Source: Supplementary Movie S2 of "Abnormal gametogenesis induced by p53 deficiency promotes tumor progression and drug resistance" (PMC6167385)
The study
The authors compare mouse cells and human cancer cell lines with and without the tumour suppressor p53, in culture and in mice, and test whether p53 affects the appearance of cells with germ-cell features.

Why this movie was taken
It follows individual large cells over time in a living culture. According to the supplementary legend, these are p53-/- bone marrow-derived cells (BMDCs) in semisolid (methylcellulose) medium; the authors call the large cells of interest 'oocyte-like large cells'. The main text cites the movie numbers differently (S2 as p53-/- HCT116 human colon cancer cells in regular medium), so cell type and medium are not fully certain. Single panel, greyscale transmitted light with a phase-contrast look; no fluorescent marker is visible. In the first and last frames there are no labels, clock or scale bar. Frame interval, total duration and scale are not stated.

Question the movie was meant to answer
What happens over time to the large cells in this culture, in shape, position, number and relation to neighbouring cells?

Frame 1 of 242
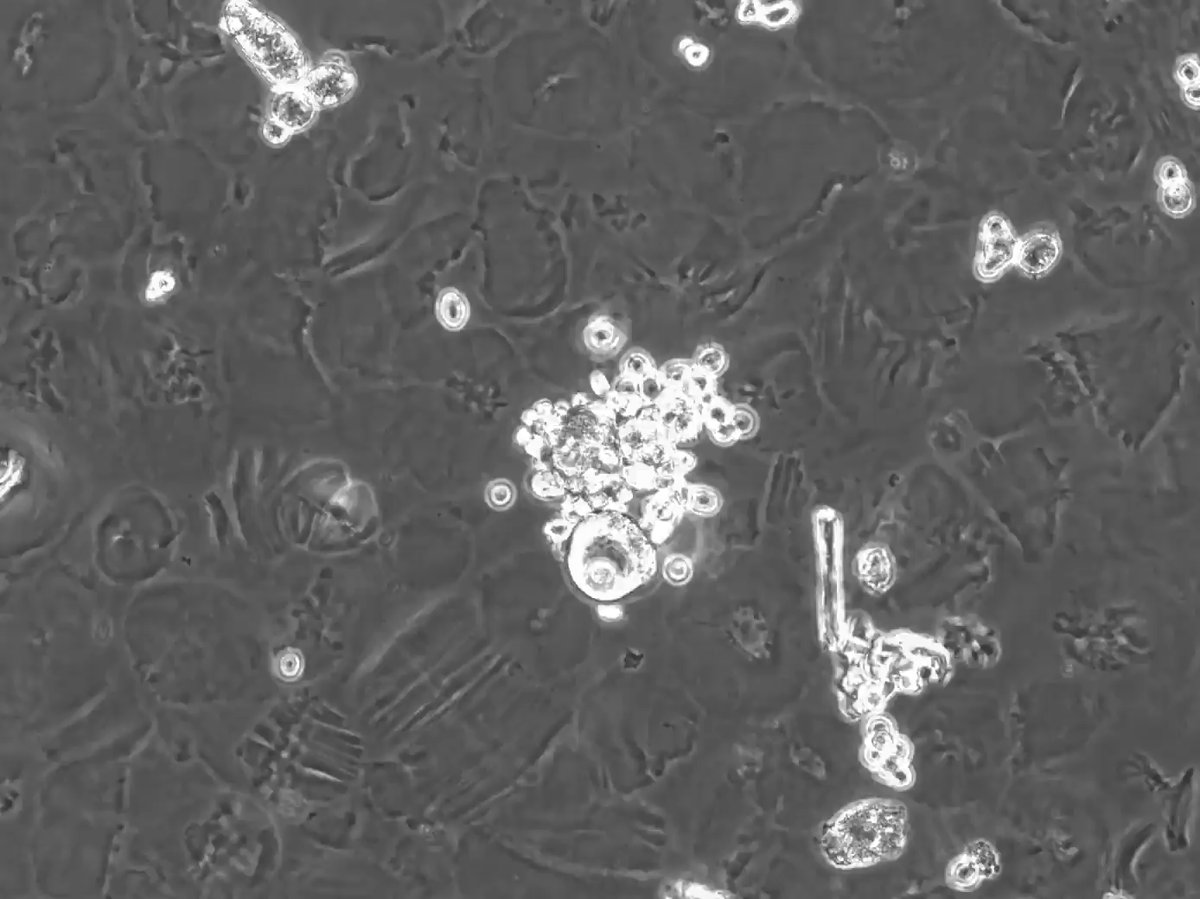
This culture appears to hold two populations: a flat, spread adherent layer, and rounded, refractile cells lying on it singly or in clumps. If these are p53-/- bone marrow-derived cells, as the legend says, the layer is probably stromal and the round cells mostly haematopoietic, but HCT116 cancer cells are not excluded. p53 normally halts or kills cells with damaged or abnormal genomes; without it, cells that failed to divide can survive as polyploid giants, and differentiation barriers can loosen. The movie asks what becomes of the large cells the authors call oocyte-like, a name resting here on size and shape alone.

At the start, one such cell sits against a dense aggregate of much smaller round cells, several times their diameter, with a smooth, sharply bounded outline that suggests an intact surface. Inside it, an off-centre round body borders a darker region; this could be a nucleus, a vacuole or an engulfed neighbour, and phase contrast cannot decide. The large cell could have grown within the aggregate, formed by fusion, or simply stuck to it. Granular, irregular clumps elsewhere are probably dying cells or debris, while parallel ridges in the flat layer suggest tensioned, contractile cells or folds.

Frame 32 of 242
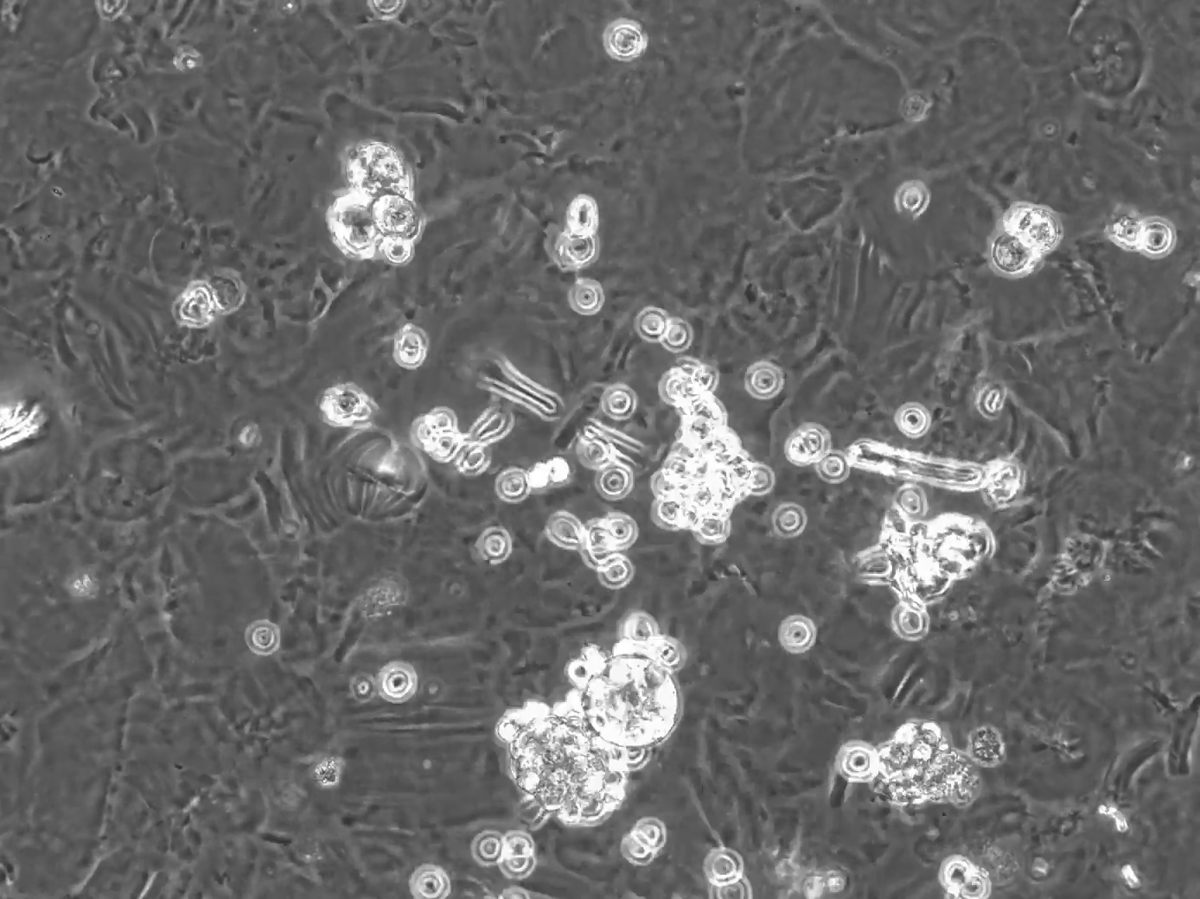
The mixed aggregate comes apart, showing that its cells were held by weak, reversible contacts rather than a shared tissue. Small round cells disperse over the adherent layer, some regrouping into clusters, so their apparent increase reflects release at least in part; no clear division is visible.

The large cell first breaks away alone. A granular companion, a rounded mass that had sat in the lower part of the aggregate, then meets it, and the two leave together with a few small cells stuck to the large cell. It travels about three of its own diameters across a layer that shifts far less, then partly returns as the pair changes orientation. This looks more like passive rolling, pushed by flow or neighbours, than crawling, and such freedom fits a fluid medium better than a stiff gel.

Through all this the large cell stays round, sharply bounded and about the same size, so it is mechanically robust and shows no fragmentation. Its distinct inner body gives way to a mottled interior, through rotation or real reorganisation. Easy separation weakens fusion in progress, but does not exclude earlier fusion or failed division. A second round, dark-centred cell, nearly nine-tenths its diameter, briefly enters at the edge of the field, so it is not the only giant cell here.

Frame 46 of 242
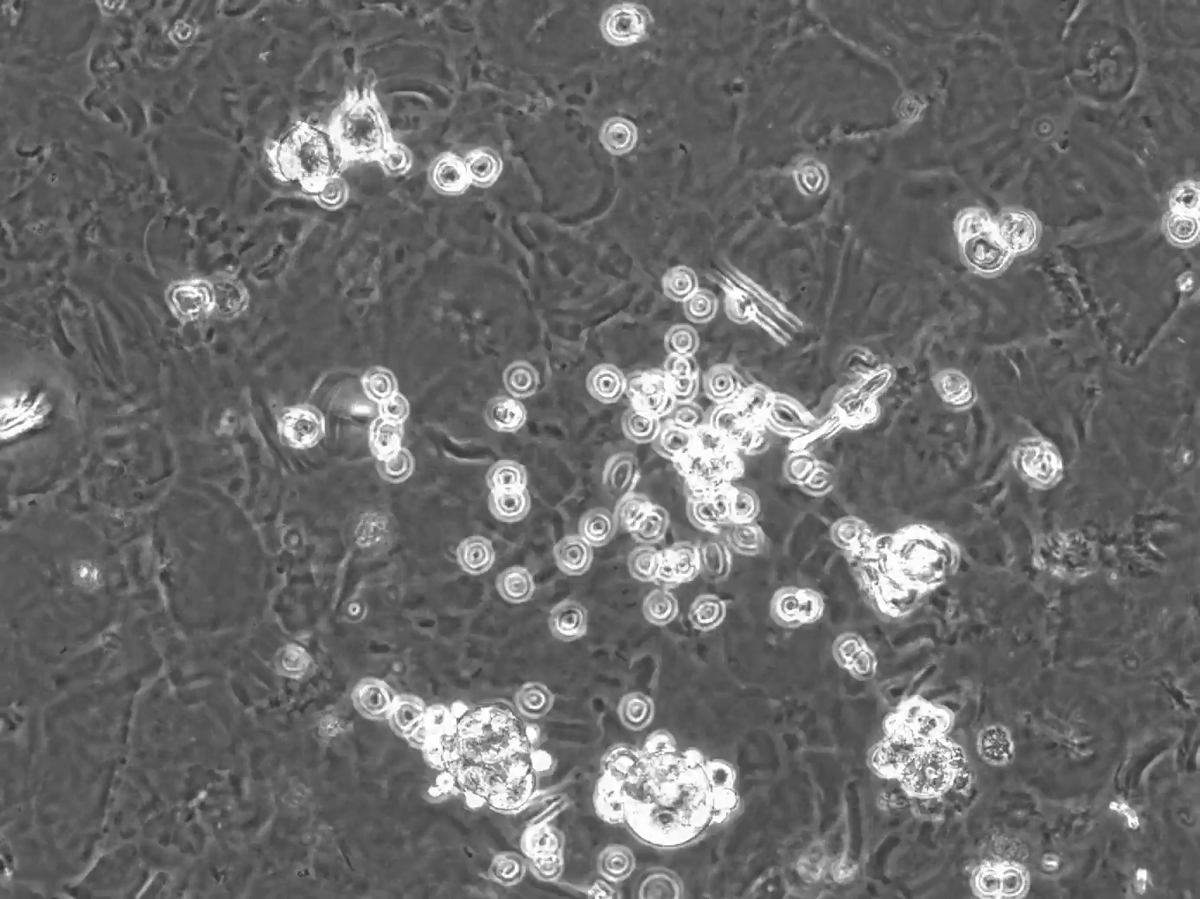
The large cell and its granular companion now part, so their contact was adhesion, not a stage of fusion. A loose string of small round cells briefly spans the gap before it thins out, and the two end about a diameter apart. They take different paths, with the companion drifting away and then partly returning, so one shared flow does not explain the movement. Local pushing or pulling by attached cells probably contributes.

The large cell keeps its size and smooth rim, but small round bodies stay gathered on part of its surface. They look like the free small cells, which suggests repeated sticking, although blebs are not excluded. Its dark interior region becomes prominent and then mottled again, as expected if the cell rotates. The companion, also edged with small bodies, now looks rounder and could be a second large cell or a compact aggregate.

The central cluster keeps loosening and regrouping. Beside it, a cell seen out of focus as parallel streaks stays in one area for many frames, lengthens toward a small bright body until it spans well over the large cell's diameter, then shortens. That is an elongated cell extending and withdrawing a process. A straight, blunt rod swings nearby without bending, which fits a stiff fibre at least as well as a cell.

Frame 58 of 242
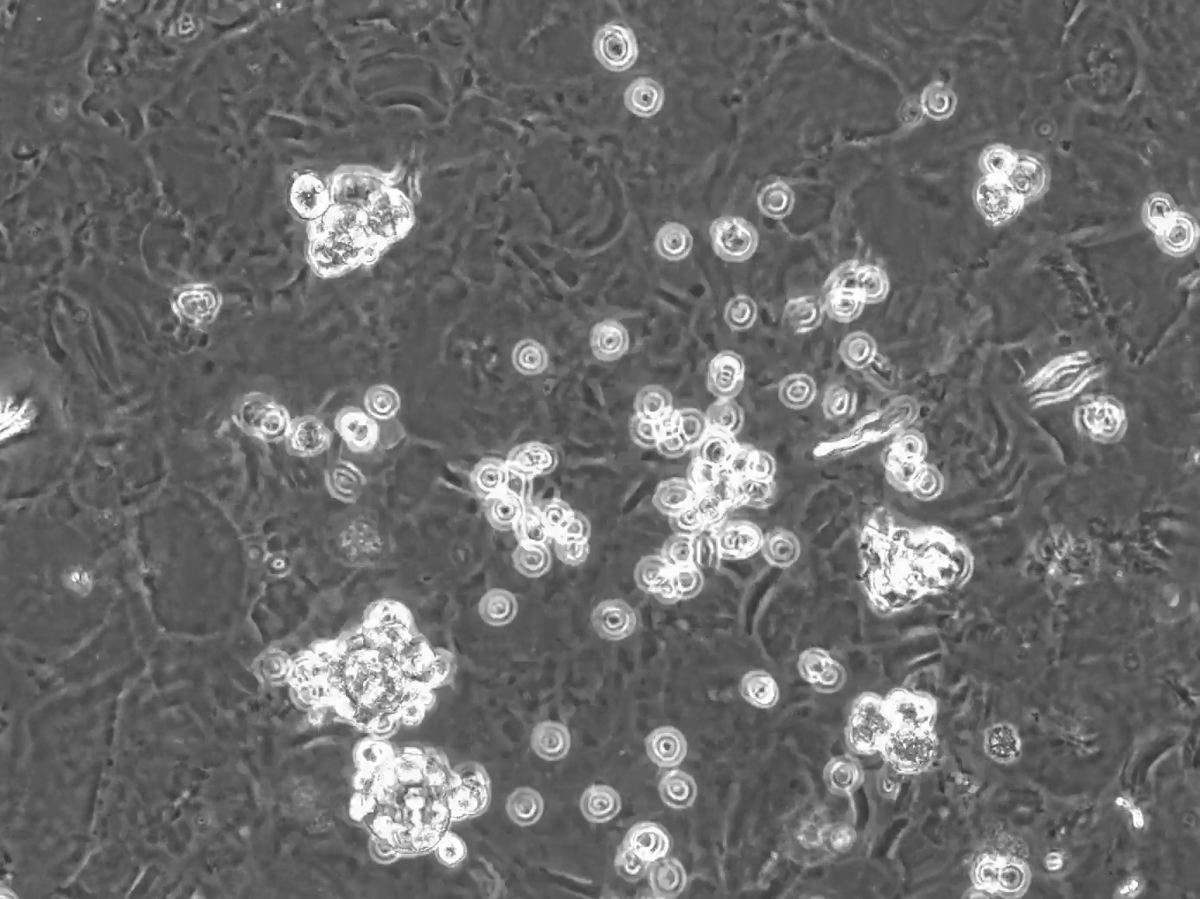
The large cell and its companion come back together, so their separation was temporary: both drift the same way, the large cell by nearly three of its own diameters and the companion by about half as far. Small round cells bridge the narrowing gap before the pair meets. Sticky small cells probably act as linkers between bodies that are carried or tugged along, and nothing here suggests membrane fusion.

Midway, the large cell shows a smooth, largely bare rim enclosing several dark patches around a bright central body. These could be vacuoles, nuclei, engulfed cells or cells lying above or below it. By the end, small bodies crowd it and the rim is hard to follow, so its integrity is now uncertain. The companion becomes lumpier, favouring an aggregate at least on its surface.

Elsewhere, small clumps coalesce while the central cluster sheds cells that regroup beside it. The straight rod keeps much the same place and tilt throughout, with round cells stuck to it; it could be an elongated, attached cell, but its unbending form also fits an inert fibre.

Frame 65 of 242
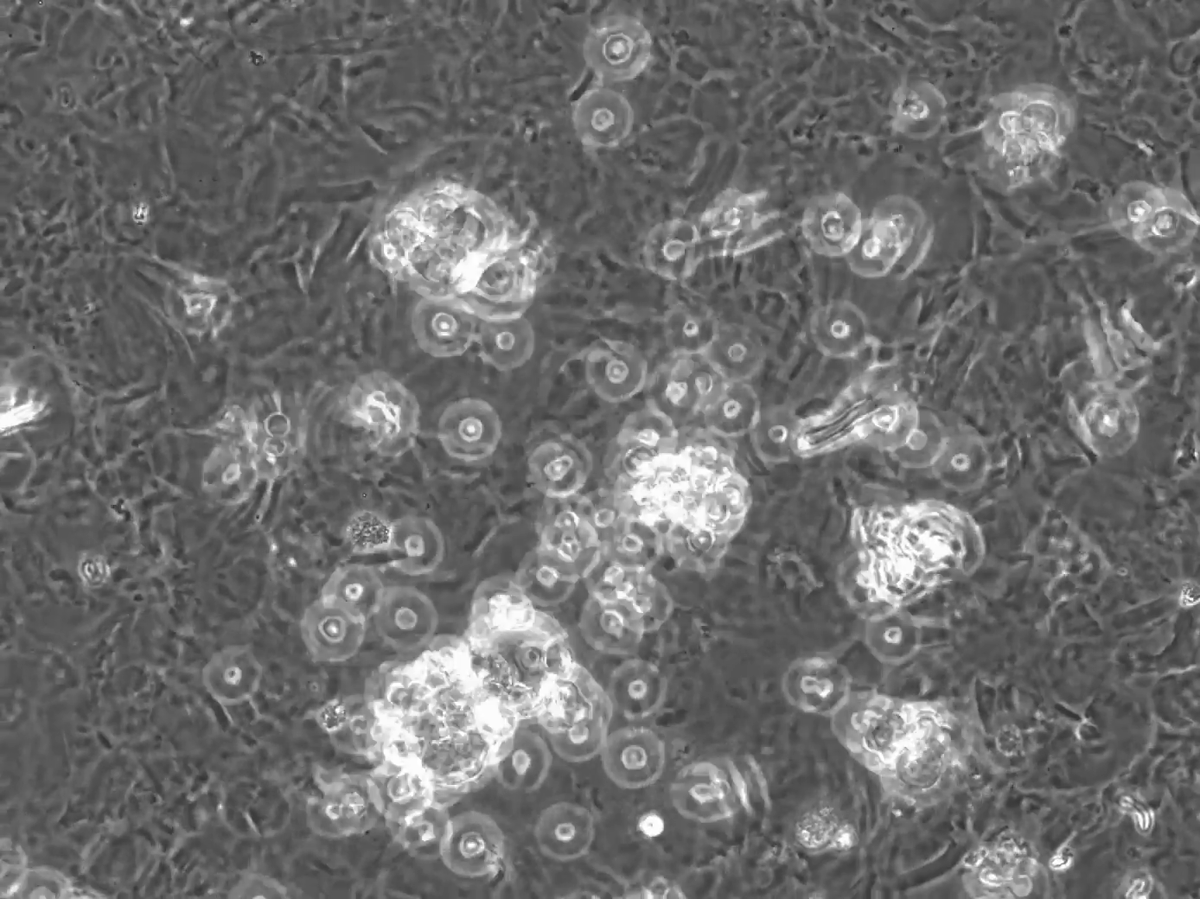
The large cell pivots around its companion without letting go: it starts below it, passes along its flank and ends on the opposite shoulder, carrying small cells on its surface. Contact that allows this much sliding or rolling is probably a shifting bed of sticky small cells, and it argues again against fusion, though the final contact is too crowded to trace both surfaces. The large cell's smooth rim returns during the swing, around a dark interior, so the earlier doubt about its integrity came from overlying cells. I see no split or bud.

The main central cluster draws into a compact, rounded mass, while the looser group beside it disperses and its cells form a transient string toward the large cell. Another aggregate drifts inward and takes up a rounded neighbour. Reversible adhesion, perhaps helped by active small-cell motility, could explain both behaviours.

The small cells' suddenly broad halos reflect refocusing toward the adherent layer, not swelling; they evidently sit above it.

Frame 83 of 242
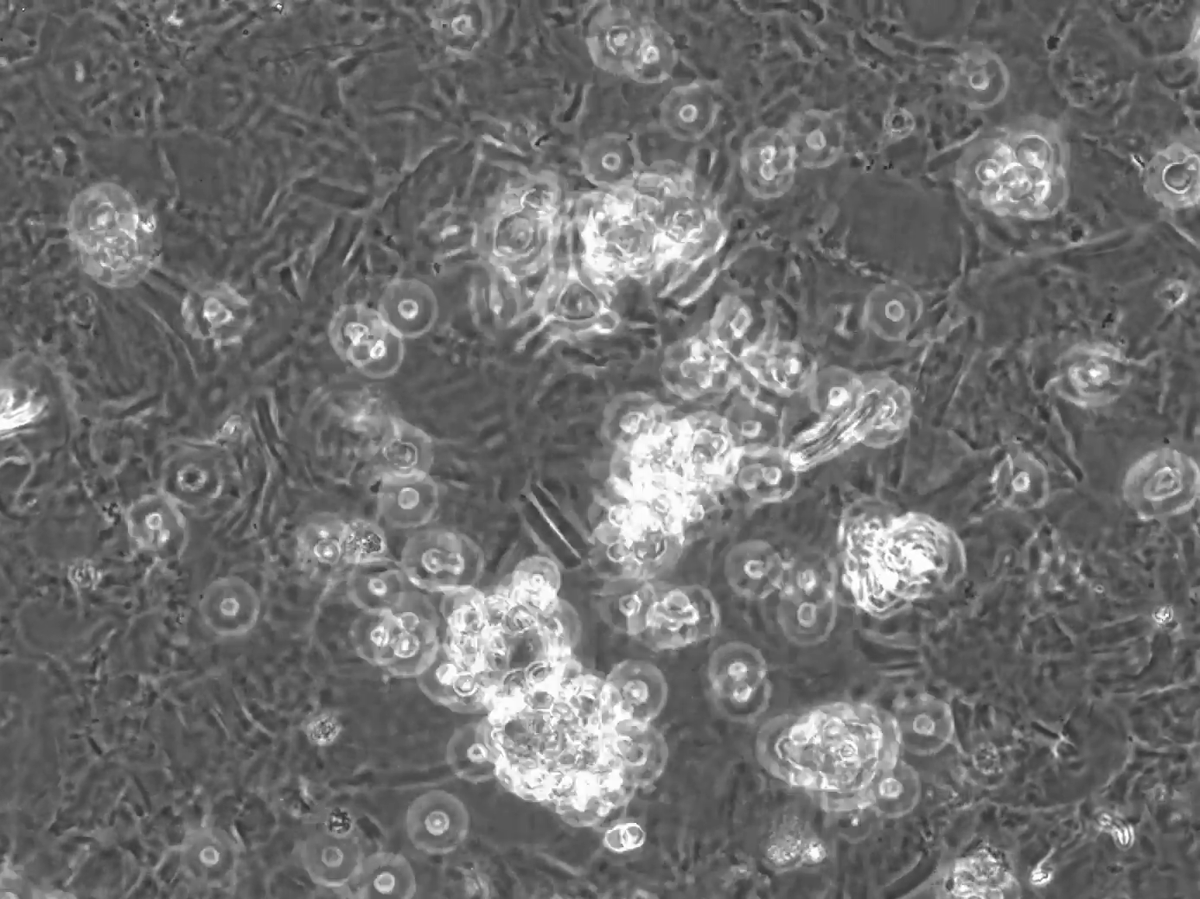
The large cell and its companion, still attached to each other, dock with the central cluster of small cells and then pull free. The free small cells lying between them are gathered into a bridge, the bodies pack into one continuous mass, and a clear gap reopens by the end. Contact this close without lasting union again points to reversible adhesion among the coating cells. The pair also swings around so that its axis is turned, and both members carry a thick coat of small cells. A dark interior still marks the probable large cell, but its rim is hidden, so I cannot say whether it changed.

The upper aggregate sheds and regains cells, and some of its larger members are not simply round: midway, one beside it is angular and sends out long, straight processes. It is probably a process-bearing cell, such as a macrophage or stromal cell, rather than another giant. By contrast, the straight rod and the lobed aggregate below it barely move, so they are probably held by the adherent layer. A small bright body alternates between one and two outlines, which suggests a tumbling doublet rather than division.

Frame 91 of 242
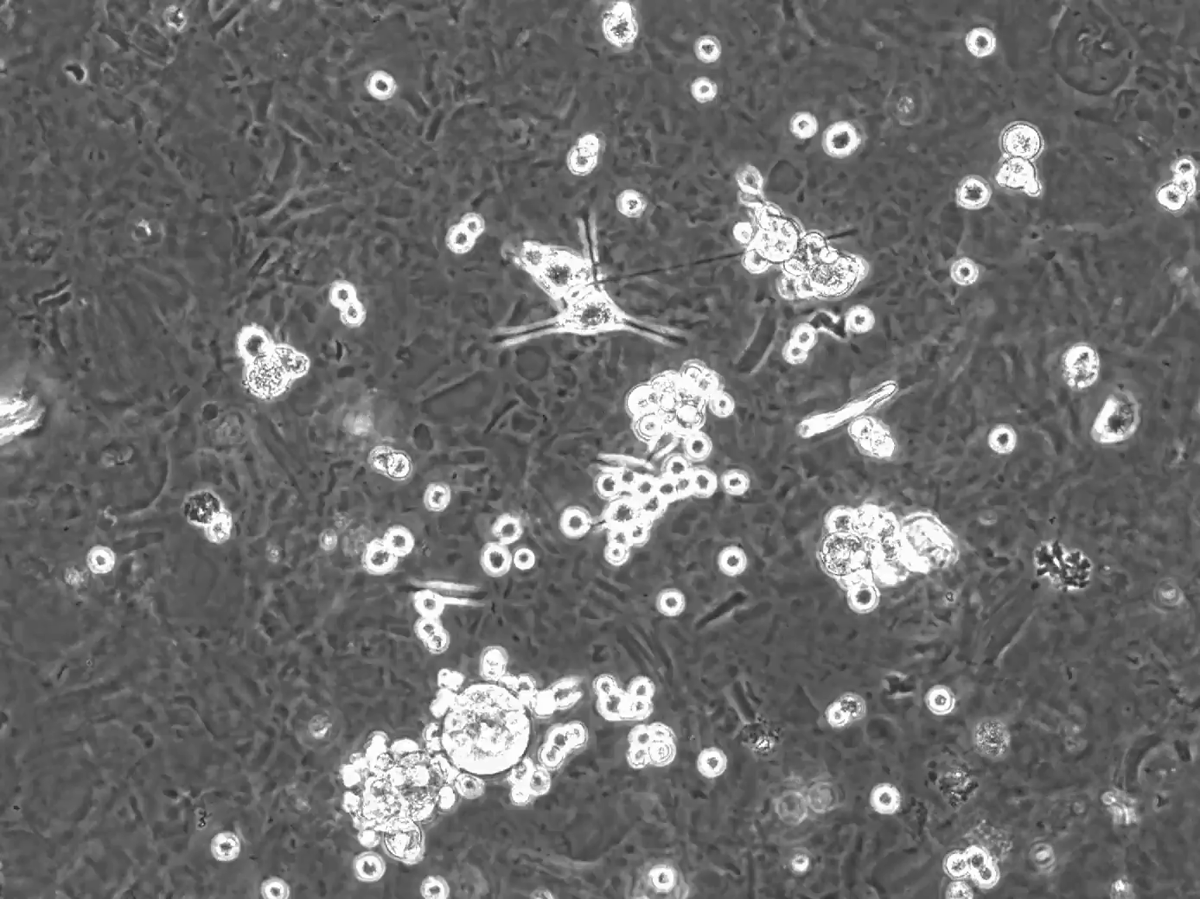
The large cell is still intact and attached to its companion. The pair drifts away from the central cluster, collecting a side arm of small cells. Meanwhile, the free aggregate near the edge travels inward, brushes the central cluster through a strand of small cells, then docks with the anchored lobed aggregate, another case of reversible adhesion and passive or cell-driven drift.

The upper group splits. A compact aggregate moves off, leaving two larger cells in contact, one rounded and one with long, straight processes that seem stretched between attachment points; they may be stromal cells or macrophages. A thin strand still spans the gap to the departing aggregate.

A sudden refocus into the plane of the round cells settles several points. The large cell shows one smooth, continuous rim around a granular interior without a clear nucleus, and is about three to four small-cell diameters wide. Its surface bodies are separate round cells, so blebs are unlikely. The companion is mostly an aggregate of small cells, and the central cluster's apparent compactness was partly defocus. The rod stays straight and featureless, so whether it is a cell remains open.

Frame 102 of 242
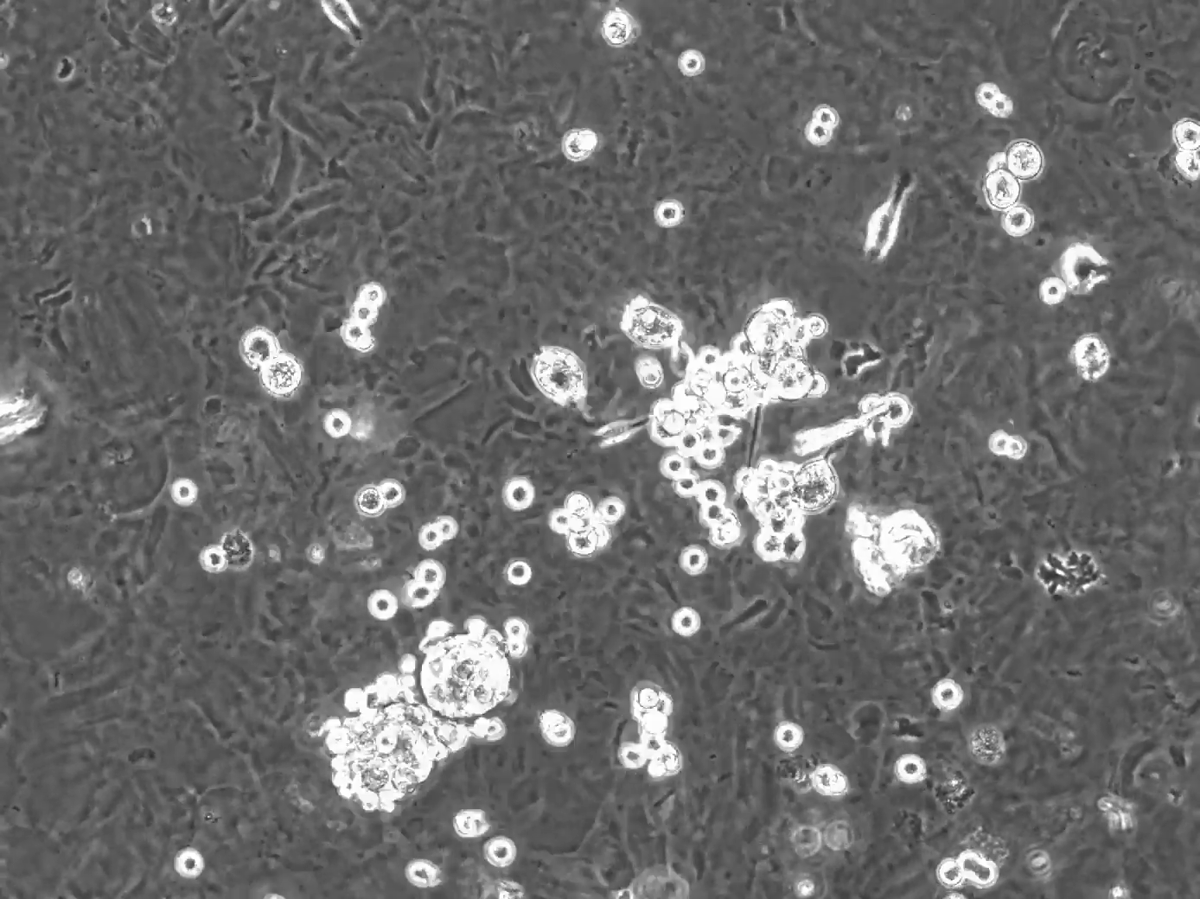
Process-bearing cells link the aggregates and probably help to draw them together, so passive drift need not be the whole story. The thin strand between the upper aggregate and the two process-bearing cells disappears first. The aggregate then sends a stout process toward the rod while a thin strand on its far side reaches toward a slender cell. Once that far strand is gone, the aggregate shifts about one large-cell diameter into the central cluster within a single frame. This is what contractile, perhaps actomyosin-driven, traction would do when one anchor releases, but no force is measured and flow could contribute.

The two process-bearing cells part, withdraw most of their long processes and become compact and tapered, one briefly tethered to the central cluster, so the shape is reversible and probably migratory, as in macrophages or stromal cells.

The free aggregate leaves the anchored one and joins the central group, exposing a rounded cell about half the large cell's width. Similar processes briefly link the large cell to small neighbours. It keeps its size, smooth rim and companion, without visible division or fusion.

